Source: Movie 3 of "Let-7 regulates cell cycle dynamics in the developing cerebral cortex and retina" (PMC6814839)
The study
The authors ask how the microRNA let-7 relates to the cell cycle in neural progenitors, using mouse embryonic cortex and retina and cultured cells, including HER10, an adenovirus-12-immortalised human embryonic retinoblast line. In some experiments they raise let-7 with a mimic or lower it with an antagomiR.

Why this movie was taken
It is the control example in a live-imaging set measuring cell cycle phase lengths; companion movies show let-7 antagomiR and mimic. The cells are a stable HER10-FUCCI line; the methods say controls received control oligos. Cdt1-RFP (red) reports G1; Geminin-GFP (green) reports S/G2/M. Cells were also incubated with the DNA dye SiR-DNA, probably the grey/white signal, though its display colour here is not stated. Single panel, spinning disk confocal, one frame every 7 min; the printed clock (h:min) runs from 00:00 to 20:32. Arrows were added by the authors to mark the cell being followed. No scale bar is given.

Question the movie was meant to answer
How do the FUCCI colours of a tracked control cell change over time, and how long does each phase last?

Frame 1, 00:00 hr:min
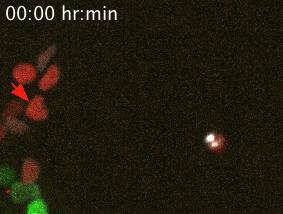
These HER10 retinoblasts cycle without synchrony, and their nuclei report cell cycle phase through two reporters that the cell destroys at opposite times. In FUCCI cells generally, APC/C-Cdh1 degrades the Geminin reporter from late mitosis through G1, so Cdt1 reporter builds up alone. At S-phase entry, APC/C shuts off and ubiquitin ligases such as SCF-Skp2 remove Cdt1 reporter while Geminin accumulates until division. The switch therefore reads out ligase activity and, through it, G1 exit. Adenovirus E1A normally disables Rb, so the G1 brake is probably weakened in this line. let-7 is known in other cells to repress cyclins and CDKs; this control, with normal let-7, sets the baseline phase lengths.

The marked cell is in G1: its nucleus holds strong Cdt1 reporter and no evident Geminin. Its last division was not filmed, so its time already spent in G1 is unknown. Most neighbours are also Cdt1-positive, while a few cells in the lower cluster carry Geminin and are in S, G2 or M. Paler nuclei with weak Cdt1 may be in early G1, or lie out of focus. The isolated cell with compact, intensely bright bodies is probably dying, its chromatin condensed, if that signal is SiR-DNA.

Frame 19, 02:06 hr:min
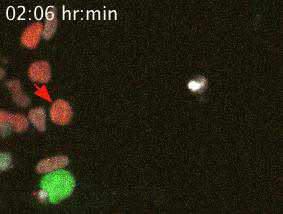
The marked retinoblast is probably beginning to leave G1. Its nucleus keeps Cdt1 reporter at full strength, but Geminin, flat at background until about 01:30, starts to rise by 01:45 to 02:06, before Cdt1 is cleared. In FUCCI cells this overlap marks the G1/S transition, when APC/C-Cdh1 is shutting off but S-phase destruction of Cdt1 has not caught up. The uppermost Cdt1-positive neighbour shifts similarly while the nucleus between them does not, so a display-wide change is unlikely; DNA dye is still loading into all nuclei, but that pales both reporters equally. Persistence of the shift would confirm it.

The marked nucleus also bends and then rounds as the cell migrates, probably under cytoskeletal and neighbour forces. Below, the strongly Geminin-positive cell migrates fully into view and proves to be large; it stays undivided with an uncondensed nucleus, so it is in S or G2.

The pale nuclei remain sharply outlined and weak in Cdt1, so defocus explains them less well than early G1 or low reporter expression. The isolated cell's bright bodies stay condensed and its Cdt1 signal fades, supporting death.

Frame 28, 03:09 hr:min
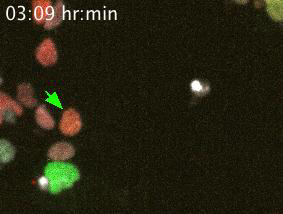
The marked retinoblast is going through the G1/S transition. The mixed signal persists and deepens over the hour, so Geminin reporter is probably accumulating while Cdt1 reporter remains. The neighbour just above it stays Cdt1-dominated, again arguing against a display-wide change. The authors' arrow switches to its S/G2/M colour between 02:06 and 02:20, marking their call of G1 exit, so the filmed part of G1 lasts just over 2 h, a minimum. The gradual change fits Geminin building up through synthesis once APC/C-Cdh1 activity falls; clear S-phase removal of Cdt1 is not yet visible.

A cell entering at the upper right carries both reporters at more comparable levels, probably further through the same transition. The pale nucleus beside the marked cell gains Cdt1 signal, supporting early G1.

The large Geminin-positive nucleus becomes irregular and lobed without dividing, which weakens the idea of mitotic rounding and favours late S or G2. The small body beside it brightens and compacts, possibly condensed chromatin from a dying cell.

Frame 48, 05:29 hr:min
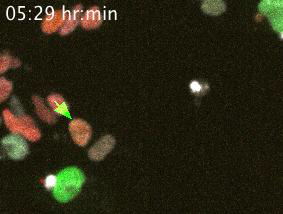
The marked retinoblast is now probably in early S phase and has begun to clear its Cdt1 reporter. Cdt1 holds at its G1 level until about 04:50, then falls by roughly a fifth by 05:29, while Geminin has levelled off. Over the same period the nucleus's summed DNA-dye signal rises about a quarter above its 02:00 to 04:00 level, which fits the start of replication, although one optical section measures DNA content only roughly. Neighbours to its left keep strong Cdt1, so bleaching alone is unlikely. Replication and Cdt1 loss therefore seem to begin about 2.5 h after the authors' G1-exit call, and the clearance, probably through SCF-Skp2, is gradual. The arrow's partial colour change probably comes from its overlap with a Cdt1-positive neighbour, not a new phase call.

The pale nucleus beneath it also loses Cdt1 signal, and has done so steadily since early in the movie. My early-G1 reading therefore looks doubtful for this nucleus, which may be a low expresser in S.

The large cell stays strongly Geminin-positive and undivided. Its nucleus becomes smoother, with dim patches that may be nucleoli, consistent with S or G2. The condensed body travels with it, perhaps dying-cell debris stuck to its surface.

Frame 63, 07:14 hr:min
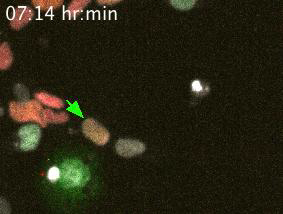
The large Geminin-positive cell has probably just entered mitosis. Until 07:00 its reporter is confined to a sharply bounded nucleus; by 07:14 it has spread into a broad halo, leaving a paler centre where DNA dye shows through, probably condensing chromatin. This fits nuclear envelope breakdown, normally driven by cyclin B-CDK1, which lets nuclear Geminin reporter diffuse into the cytoplasm within 14 min. Dilution, rather than destruction, could explain the dimmer centre, since APC/C normally degrades Geminin later. The cell was therefore probably in late G2 just beforehand. A dying cell leaking its contents is the alternative; chromosome separation would decide.

The marked retinoblast continues its slow S-phase clearance of Cdt1 reporter, its nucleus becoming more evenly mixed, while the pale companion loses nearly all its Cdt1 signal. The elongated neighbour to its left shifts from Cdt1-dominated toward a mixed signal, probably starting its own G1/S transition, while the adjacent nuclei remain Cdt1-dominated.

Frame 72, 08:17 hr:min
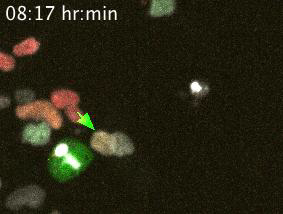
The large Geminin-positive cell is in mitosis and reaches metaphase, so death by leakage, the alternative I left open, is now unlikely. By 07:28 its DNA has condensed into bright clumps within a rounded cell filled with Geminin reporter. Over the next 14 min the clumps gather into a compact bar, the metaphase plate seen edge-on, as expected when spindle microtubules capture kinetochores and motors align the chromosomes.

The plate then holds for at least 35 min without separating. In other cells the spindle checkpoint restrains APC/C-Cdc20 until every kinetochore is attached; the persisting Geminin reporter is compatible with such a delay, though attachment is not visible here. The condensed body stays beside one end of the plate but predates mitosis, so it is not a lagging chromosome; it may be engulfed or adherent debris.

The marked retinoblast remains undivided, its nucleus rounder and its Cdt1 reporter still slowly falling, consistent with continuing S phase.

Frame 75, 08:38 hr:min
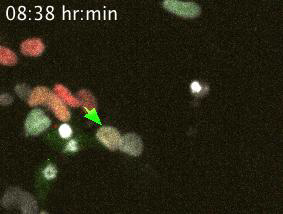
The large Geminin-positive cell completes mitosis, so its long metaphase was a delay and not a lasting arrest. Its plate persists to 08:24; by 08:31 the DNA has broadened into patches and the cell has lengthened, probably in early anaphase. By 08:38 two compact DNA masses lie far apart, perpendicular to the old plate, as expected when separase cuts cohesin and the spindle pulls sister chromatids apart. The ring-shaped mass is probably a chromosome rosette seen along the spindle axis. The dark gap between the cytoplasms suggests cytokinesis is well advanced.

Geminin reporter falls sharply by 08:38, while the adjacent Geminin-positive nucleus keeps its signal. Destruction through APC/C, probably released from the checkpoint, therefore fits better than bleaching, although spreading of the cells may add dilution. Envelope breakdown to anaphase took roughly 70–90 min.

The condensed body stays beside one daughter, undivided, confirming that it is not part of the plate. The marked retinoblast remains mixed, consistent with S phase.

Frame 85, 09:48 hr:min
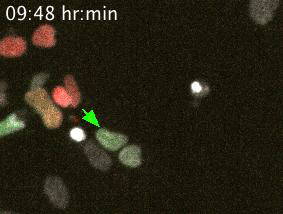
The dividing cell has exited mitosis, and its two daughters have entered G1. By 08:52 the compact DNA masses have become two broad, pale nuclei, as expected when CDK1 activity falls, chromatin decondenses and envelopes reform. The cytoplasmic Geminin reporter is gone. Reformed nuclei would normally reimport any surviving reporter, so their lack of Geminin favours APC/C-driven destruction over dilution. Almost an hour later neither daughter shows clear Cdt1 reporter, which probably has to be resynthesised. Pale nuclei can therefore be early G1 cells, although low expression also remains possible.

The marked retinoblast has now cleared almost all its Cdt1 reporter. The fall has been steady since about 04:50, passing below Geminin around 08:40 and under a tenth of its G1 level by about 09:34, while Geminin itself stays level, so the nucleus looks Geminin-dominated because Cdt1 is lost. Its summed DNA-dye signal is about 1.7 times its early level and still rising, which fits progress through S phase. Its pale companion likewise loses its last Cdt1 while its modest Geminin barely changes, supporting a low expresser in S or G2. The elongated neighbour still holds about half its Cdt1, while adjacent cells keep theirs, arguing against general bleaching.

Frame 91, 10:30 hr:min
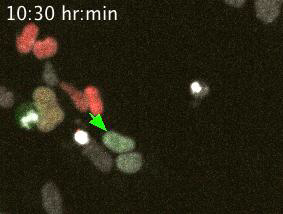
A second Geminin-positive retinoblast, at the left edge of the cluster, enters mitosis. At 09:55, as it lies partly out of view, Geminin reporter already spreads diffusely around it; at 10:02 its DNA is mottled inside a rounded body with a faint halo, so the envelope has probably broken down between these times. By 10:09 to 10:16 the chromatin has tightened into bright clumps with a Geminin halo around them. By 10:23 the chromosomes form a bar, consistent with a metaphase plate seen edge-on; by 10:30 the bar is tilted and uneven, suggesting spindle rotation or incomplete alignment. The persisting halo indicates that APC/C has not yet destroyed most of the Geminin.

The elongated neighbour keeps clearing Cdt1 reporter, while nearby G1 cells stay strongly Cdt1-positive. It becomes lobed beside the rounded mitotic cell, perhaps partly from pressure, but its chromatin does not condense, so it is not dividing.

The marked retinoblast and its companion remain Geminin-dominated and undivided, consistent with S or G2. The earlier daughters, nearly 2 h after separation, show at most a trace of Cdt1, indicating slow reaccumulation.

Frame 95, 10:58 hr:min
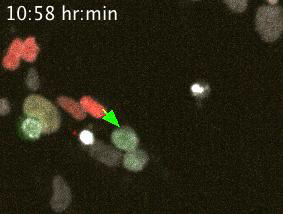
The second mitotic retinoblast remains in mitosis, and its chromosome plate has probably turned to face the viewer. Its DNA goes from a bar at 10:30 to a broader band at 10:37, then to a mottled disc with a dimmer centre from 10:44 to 10:58. Chromosomes arranged in a ring around the spindle axis would look like this end-on, so spindle rotation now fits better than simple misalignment. In other cells, dynein pulling on astral microtubules from the cortex can turn the spindle. Geminin reporter persists around and over the DNA, arguing against completed anaphase along the viewing axis. Loss of alignment, or chromatin decondensing without division, remains possible; separation would decide.

The elongated neighbour's lobed nucleus becomes smooth and broad without dividing, supporting reversible deformation. It retains both reporters, consistent with early S phase.

The marked retinoblast rounds its nucleus but stays Geminin-dominated, with no halo or condensed chromosomes, so it is still in S or G2.

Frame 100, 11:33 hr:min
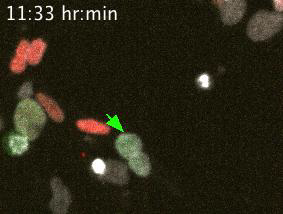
The second mitotic retinoblast is still held before anaphase, about 95 min after probable envelope breakdown, so its wait already exceeds the 70–90 min the first cell needed. Its DNA keeps a clumped, ring-like outline with a dimmer centre through 11:33, which supports a chromosome plate seen end-on and weakens the idea of decondensing without division. Geminin reporter persists over and around the DNA, so APC/C has probably not yet destroyed most of it; unattached kinetochores could explain the wait but cannot be seen here.

The broad neighbour beside it moves toward a more Geminin-dominated mix, consistent with progress through S phase. The dimmer, slender Cdt1-positive cell shifts slightly toward a mixed signal while its brighter neighbour does not, perhaps beginning G1 exit.

The marked retinoblast and its companion press together but stay Geminin-positive with uncondensed chromatin, still in S or G2. The daughter beside the condensed body remains without clear Cdt1 nearly 3 h after separation, so reaccumulation is slow or its expression is low.

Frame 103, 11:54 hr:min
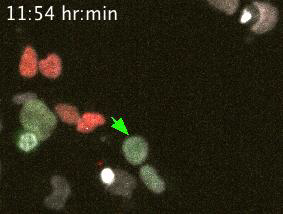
A dying cell's remains have probably been caught by a pale retinoblast near the upper right, perhaps at the start of engulfment. The isolated body with condensed chromatin travels toward this neighbour, reaching its edge by 11:47. By 11:54 the neighbour's nucleus is bent into a crescent around the body's dim, round part. In other tissues, non-professional phagocytes such as epithelial cells and fibroblasts engulf apoptotic cells (PMC5712531), and a large phagosome could indent the nucleus this way. The corpse merely pressing on the cell or lying over it remains possible; persistent joint movement would favour uptake.

The second mitotic retinoblast keeps its ring-like DNA and Geminin halo, now nearly 2 h after envelope breakdown, so its wait exceeds the first cell's. Its broad neighbour becomes more clearly Geminin-dominated, supporting continued Cdt1 clearance through S phase.

The marked retinoblast and its companion move apart as two already separate cells, not by division. Both keep Geminin in smooth, uncondensed nuclei, so they are still in S or G2.

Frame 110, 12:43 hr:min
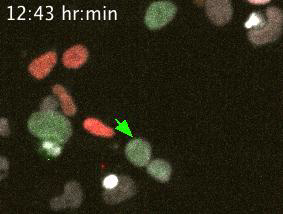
The second mitotic retinoblast is probably still held before anaphase, its plate turning toward edge-on. Its DNA keeps the clumped ring through 12:36, then by 12:43 becomes a short, uneven bar of two bright, touching clumps. Because the clumps stay joined and the Geminin halo remains, spindle rotation explains this better than cohesin cleavage, as it did in the earlier bar-to-ring change; wider separation would be needed to call anaphase. About 165 min have passed since probable envelope breakdown, well beyond the first cell's 70–90 min.

The pale retinoblast near the upper right keeps its crescent nucleus around the corpse for almost 50 min as the two shift together, which favours uptake over chance contact.

The broad neighbour retains little Cdt1 reporter and is now strongly Geminin-dominated, as expected further into S phase. The slender cell grows duller and more mixed while its bright neighbour does not, supporting G1 exit.

The marked retinoblast and its companion remain Geminin-positive and uncondensed, so neither shows mitotic entry. The marked nucleus's summed DNA-dye signal is now nearly twice its early level, so replication is probably almost complete. The daughter beside the condensed body still lacks clear Cdt1 4 h after separation.

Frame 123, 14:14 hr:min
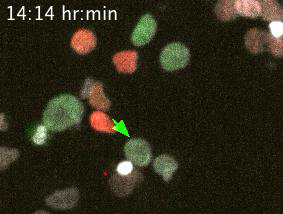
The second mitotic retinoblast is still held before anaphase, more than 4 h after probable envelope breakdown. By 12:57 its chromosomes form a single bar, consistent with a plate turned edge-on; the bar persists, then looks shorter at 14:14, and no separated masses appear. The Geminin halo remains, suggesting that APC/C has not destroyed most of it. Checkpoint signalling from poorly attached chromosomes could explain this; light or dye stress is another possibility.

The daughter beside the condensed body is regaining Cdt1 reporter: a weak but steady excess over its dye signal appears by about 13:30 to 14:14, 5 to 6 h after birth, while its sister shows almost none. G1 cells therefore carry little reporter for hours.

The slender cell becomes more evenly mixed, supporting its G1/S transition. The bright Cdt1-positive cell beside it also starts to gain Geminin between 12:43 and 14:14 at full Cdt1, and the upper-left cell does so from about 13:11, while that cell's right-hand neighbour changes little.

The marked retinoblast stays Geminin-positive and undivided. Its DNA-dye signal has been flat at about twice its early level since around 12:00, so it is probably now in G2. Near the upper right, the corpse is no longer clearly cupped by one crescent nucleus, although they stay in contact.

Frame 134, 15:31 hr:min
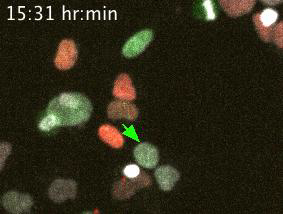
A third retinoblast, the rounded Geminin-positive cell above and to the right of the marked one, probably enters mitosis. Its nucleus is broad and smooth at 14:56, then by 15:03 is smaller and richer in DNA signal, with faint Geminin around it, as expected when chromatin condenses and the envelope opens. By 15:17 it holds bright clumps in a Geminin halo, and by 15:31 a sharp metaphase plate. Alignment within about 30 min shows that prompt congression is possible under these imaging conditions, though the cell's jump toward the edge leaves slight doubt about identity.

The second mitotic cell, by contrast, keeps Geminin and unseparated DNA more than 5 h after envelope breakdown, so its delay looks cell-specific.

The slender neighbour bends and stays mixed, consistent with early S phase; the bright Cdt1-positive cell keeps gaining Geminin without losing Cdt1, so it is at G1/S. The daughter beside the condensed body gains Cdt1 further, as G1 proceeds. A small pale nucleus that has sat beside the broad cell for hours now overlaps that cell's nucleus, probably as one cell crawls over the other.

The marked retinoblast stays Geminin-positive and uncondensed with doubled DNA signal, probably in G2.

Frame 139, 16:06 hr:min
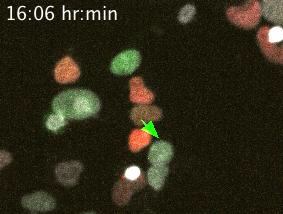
The third mitotic retinoblast has probably divided, with one daughter returning to view. Its plate slips past the edge of the field from 15:38; at 15:52 two bright DNA patches are just visible there, and by 15:59 a small, ring-like DNA mass appears nearby without Geminin halo. By 16:06 this is a broader, paler oval, as expected if APC/C has destroyed Geminin and chromatin is decondensing. Separation itself is cut off, so parentage is inferred; if right, envelope breakdown to anaphase took roughly 50 min.

The second mitotic cell, about 6 h after envelope breakdown, instead keeps its Geminin halo. Its DNA becomes a rounded ring without separating, perhaps a plate turned end-on again. The small pale nucleus shifts from the edge to the middle of the broad neighbour's nuclear profile, so its cell probably lies above or below.

A nucleus with rising Cdt1 now curves around the upper-right corpse, probably the once-pale cell that met it about 4 h ago; such lasting contact strengthens the case for uptake while the cell moves on through G1. The marked retinoblast and its companion meet again, both Geminin-positive and uncondensed: contact, not division.

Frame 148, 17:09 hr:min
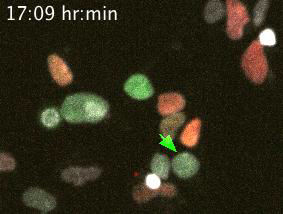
The marked retinoblast is probably still in G2, nearly 15 h after the authors' G1-exit call: its DNA-dye signal has stayed flat at about twice its early level since about 12:00. Its nucleus becomes rounder as its companion moves aside, but Geminin stays nuclear and chromatin uncondensed, so this is not yet mitotic entry. The bright Cdt1-positive neighbour, now clearly carrying Geminin too and so at or just past G1/S, flattens while squeezing between cells, then regains a fuller shape, showing a deformable nucleus. The slender neighbour becomes less Cdt1-dominated, consistent with S-phase clearance. The daughter beside the condensed body is now plainly Cdt1-positive, over 8 h after birth, while its sister has barely begun.

The second mitotic cell moves away from its broad neighbour with one ring-like DNA mass and a Geminin halo, about 7 h after envelope breakdown. Continued arrest fits; exit without division would require Geminin loss.

Another pale nucleus enters beside the third cell's presumed daughter by 16:20. It may be the sister, strengthening the case for division; both lack clear Cdt1, as expected in early G1.

The nucleus curved around the upper-right corpse straightens until the corpse only touches its tip, so contact persists but enclosure is unproven.

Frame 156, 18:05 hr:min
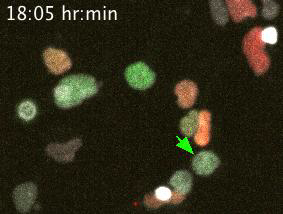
The marked retinoblast is probably still in G2, nearly 16 h after the authors' G1-exit call: its nucleus remains round and smooth, with Geminin confined inside it, doubled DNA signal and no condensed chromosomes. Its companion does not condense either.

The upper-left neighbour moves from Cdt1-dominated toward a balanced mix, supporting progress into early S phase. The uppermost Cdt1-positive cell of the marked cluster, which began gaining Geminin earlier, continues the same way, so it is leaving G1. The bright cell, now mixed, squeezes past the marked nucleus, becoming a triangle and then a narrow rod, probably under traction and neighbour pressure.

The daughter beside the condensed body has strong Cdt1 and, from about 17:20, a first Geminin signal. If that reports its G1/S transition, G1 lasted roughly 9 h in this control cell; signal from overlapping cells leaves some doubt.

The second mitotic cell keeps its ring-like DNA and Geminin halo about 8 h after envelope breakdown, so APC/C still has not cleared the reporter and arrest persists.

The small pale nucleus crosses the broad neighbour's nuclear profile to its other side, which fits a cell crawling over or under it. The upper-right nucleus, still gaining Cdt1, curves around the corpse again; reversible bending leaves uptake unresolved, though contact has lasted 6 h.

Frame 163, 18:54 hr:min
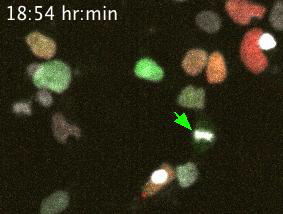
The marked retinoblast has entered mitosis, closing its filmed S/G2 phase at about 16.5 h after the authors' G1-exit call, the last 6 h or so probably in G2. Its nucleus stays smooth to 18:26, then by 18:40 the chromatin is mottled, as expected in prophase. By 18:47 bright chromosomes are gathering within scattered Geminin signal, and by 18:54 they form a metaphase plate in a faint halo. Envelope breakdown therefore probably falls around 18:40 to 18:47, with unusually quick alignment. Its companion does not condense.

The second mitotic cell was delayed, not permanently arrested. Between 18:26 and 18:40 its single DNA mass becomes two separate masses and the Geminin halo disappears, fitting APC/C activation and anaphase about 8.5 h after envelope breakdown. Both masses then become paler and broader, consistent with decondensation; whether segregation was accurate is unknown.

The daughter beside the condensed body gains more Geminin at steady Cdt1, supporting its exit from G1. The slender neighbour, now mostly cleared of Cdt1, briefly has a two-lobed nucleus, then rejoins without condensing: deformation, not division. The small pale nucleus emerges at the broad cell's edge, supporting overlap over uptake.

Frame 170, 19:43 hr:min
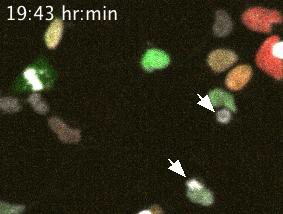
The marked retinoblast divides, so its filmed S/G2/M phase lasts a little over 17 h from the authors' G1-exit call. Its metaphase plate holds to 19:29; by 19:36 two compact DNA masses lie apart, and the authors replace their S/G2/M arrow with one on each daughter. Envelope breakdown to anaphase took roughly 45–55 min, close to the third cell and far from the second's delay. The Geminin halo disappears with separation, as expected from APC/C-driven destruction. By 19:43 the daughters are far apart: the upper has a round, decondensing nucleus, while the lower's DNA is brighter and overlaps the companion's nucleus. Neither shows clear Cdt1 reporter yet.

The Geminin-positive neighbour above is the slender cell, which has now cleared its Cdt1 about 8 h after its first mixed signal, much like the marked cell. It is notched from 19:08, probably by pressure from the rounded mitotic cell, and then bends around the daughter.

The broad left-hand retinoblast enters mitosis: its chromatin mottles at 19:22, Geminin spreads outside the nucleus between 19:22 and 19:36, and a plate forms by 19:43. About 12 to 13 h separate this from its first mixed signal, suggesting that S/G2 length varies even among control cells.

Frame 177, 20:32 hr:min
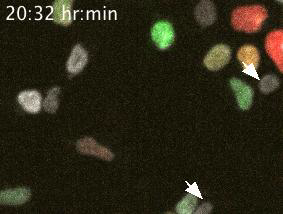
The broad left-hand retinoblast completes mitosis. Its metaphase plate holds through 19:57 and broadens at 20:04 within a Geminin halo; by 20:11 two compact DNA masses lie apart and most of the halo is gone, consistent with APC/C activation at anaphase. Envelope breakdown to anaphase took roughly 35–50 min, so prompt mitosis is available to these control cells. By 20:32 the daughters' DNA is broader and paler, as expected when chromatin decondenses.

The marked cell's daughters are now in early G1. The lower one's bright DNA becomes a pale nucleus distinct from the Geminin-positive companion it overlapped. Almost an hour after separation neither shows clear Cdt1, probably because reporter must be resynthesised. The movie therefore gives the marked lineage a full S/G2/M duration of just over 17 h but no complete G1; of the filmed births, only the daughter beside the condensed body, now out of view, probably ran through G1, in about 9 h. Its sister has only weak Cdt1 almost 12 h after birth.

The uppermost mixed cell of the right-hand cluster becomes more Geminin-weighted while other neighbours stay Cdt1-positive, supporting S-phase clearance. The Geminin-positive nucleus freed from the upper daughter loses its notch but remains elongated. The upper-right corpse stays against its now strongly Cdt1-positive neighbour, more than 8 h after contact.

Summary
HER10 retinoblasts cycle without synchrony, and their reporters follow opposing waves of protein destruction. In FUCCI cells generally, APC/C removes Geminin reporter from late mitosis through G1, while SCF-Skp2 removes the original Cdt1 reporter in S phase (PMC10958192). The marked cell begins in G1 with strong Cdt1 (00:00). Geminin starts to rise around 01:45, but Cdt1 stays at full level until about 04:50 and then falls steadily to near zero by about 09:40. Its DNA-dye signal begins to climb at about the same time as Cdt1 falls, doubles by about 12:00 and stays flat. Chromatin mottles at 18:40; chromosomes align by 18:54 and separate by 19:36, when Geminin disappears, as expected if APC/C is active at anaphase. Its daughters still lack clear Cdt1 at 20:32.

Other cells show the same order on different schedules. One holds a metaphase plate at 08:17 and separates by 08:38; one of its daughters regains Cdt1 from about 13:30 and gains Geminin from about 17:20. The broad left-hand cell separates by 20:11. Another enters mitosis around 09:55–10:02 but does not separate until 18:33–18:40. Nuclei bend and recover as the cells migrate and crowd together.

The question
The movie answers partly. The marked control cell goes from Cdt1-positive (00:00), through mixed (about 02:06 to 09:30), to Geminin-dominated (11:33, 16:06), then divides into two daughters without clear reporter (19:36 to 20:32). Using the authors' arrow change (02:20), combined S/G2/M lasts just over 17 h, including roughly 45–55 min from envelope breakdown to anaphase. FUCCI alone does not separate S from G2, but the dye signal suggests S from about 04:30 to 12:00 and about 6.5 h of G2; one optical section makes this approximate. The marked cell's G1 is incomplete: at least 2 h 20 min before the arrow change and almost 1 h in the daughters. One unmarked daughter gives a probable G1 of about 9 h (08:31 to about 17:20). Few cells cannot establish population averages or show let-7's effect.

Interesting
1. One control cell waits about 8.5 h in mitosis, with Geminin retained, then separates its DNA (18:33–18:40), while others need roughly 35–90 min. Spindle checkpoint signalling, light stress or a chromosome defect could explain it. Dye stress fits less simply: in other lines SiR-DNA delayed mitotic entry without lengthening mitosis (PMC5962532), though it can cause chromatin bridges (PMC10509460). I am confident of the delay, not its cause. Test with Mad2 and kinetochore imaging, an Mps1 inhibitor, and dye-free or low-light controls.

2. In the marked cell, Geminin rises about 3 h before Cdt1 falls or DNA signal climbs, so the arrow change may precede replication. The long G2 could be natural, or partly the G2 delay known from SiR-DNA (PMC5962532). I am fairly sure of the order, less of the lengths. Test with PCNA imaging, EdU pulses and dye-free controls.

3. Two sisters born at 08:38 diverge: the one carrying a condensed body is strongly Cdt1-positive and gaining Geminin by 18:05, while the other has weak Cdt1 to the end (20:32). Unequal inheritance, different expression or a different commitment to cycling could explain this. At the upper right another corpse stays against one cell from 11:54 onward; uptake is uncertain. Test with many sister pairs, CDK2 activity or p21 reporters, and membrane and phagosome markers in z-stacks.

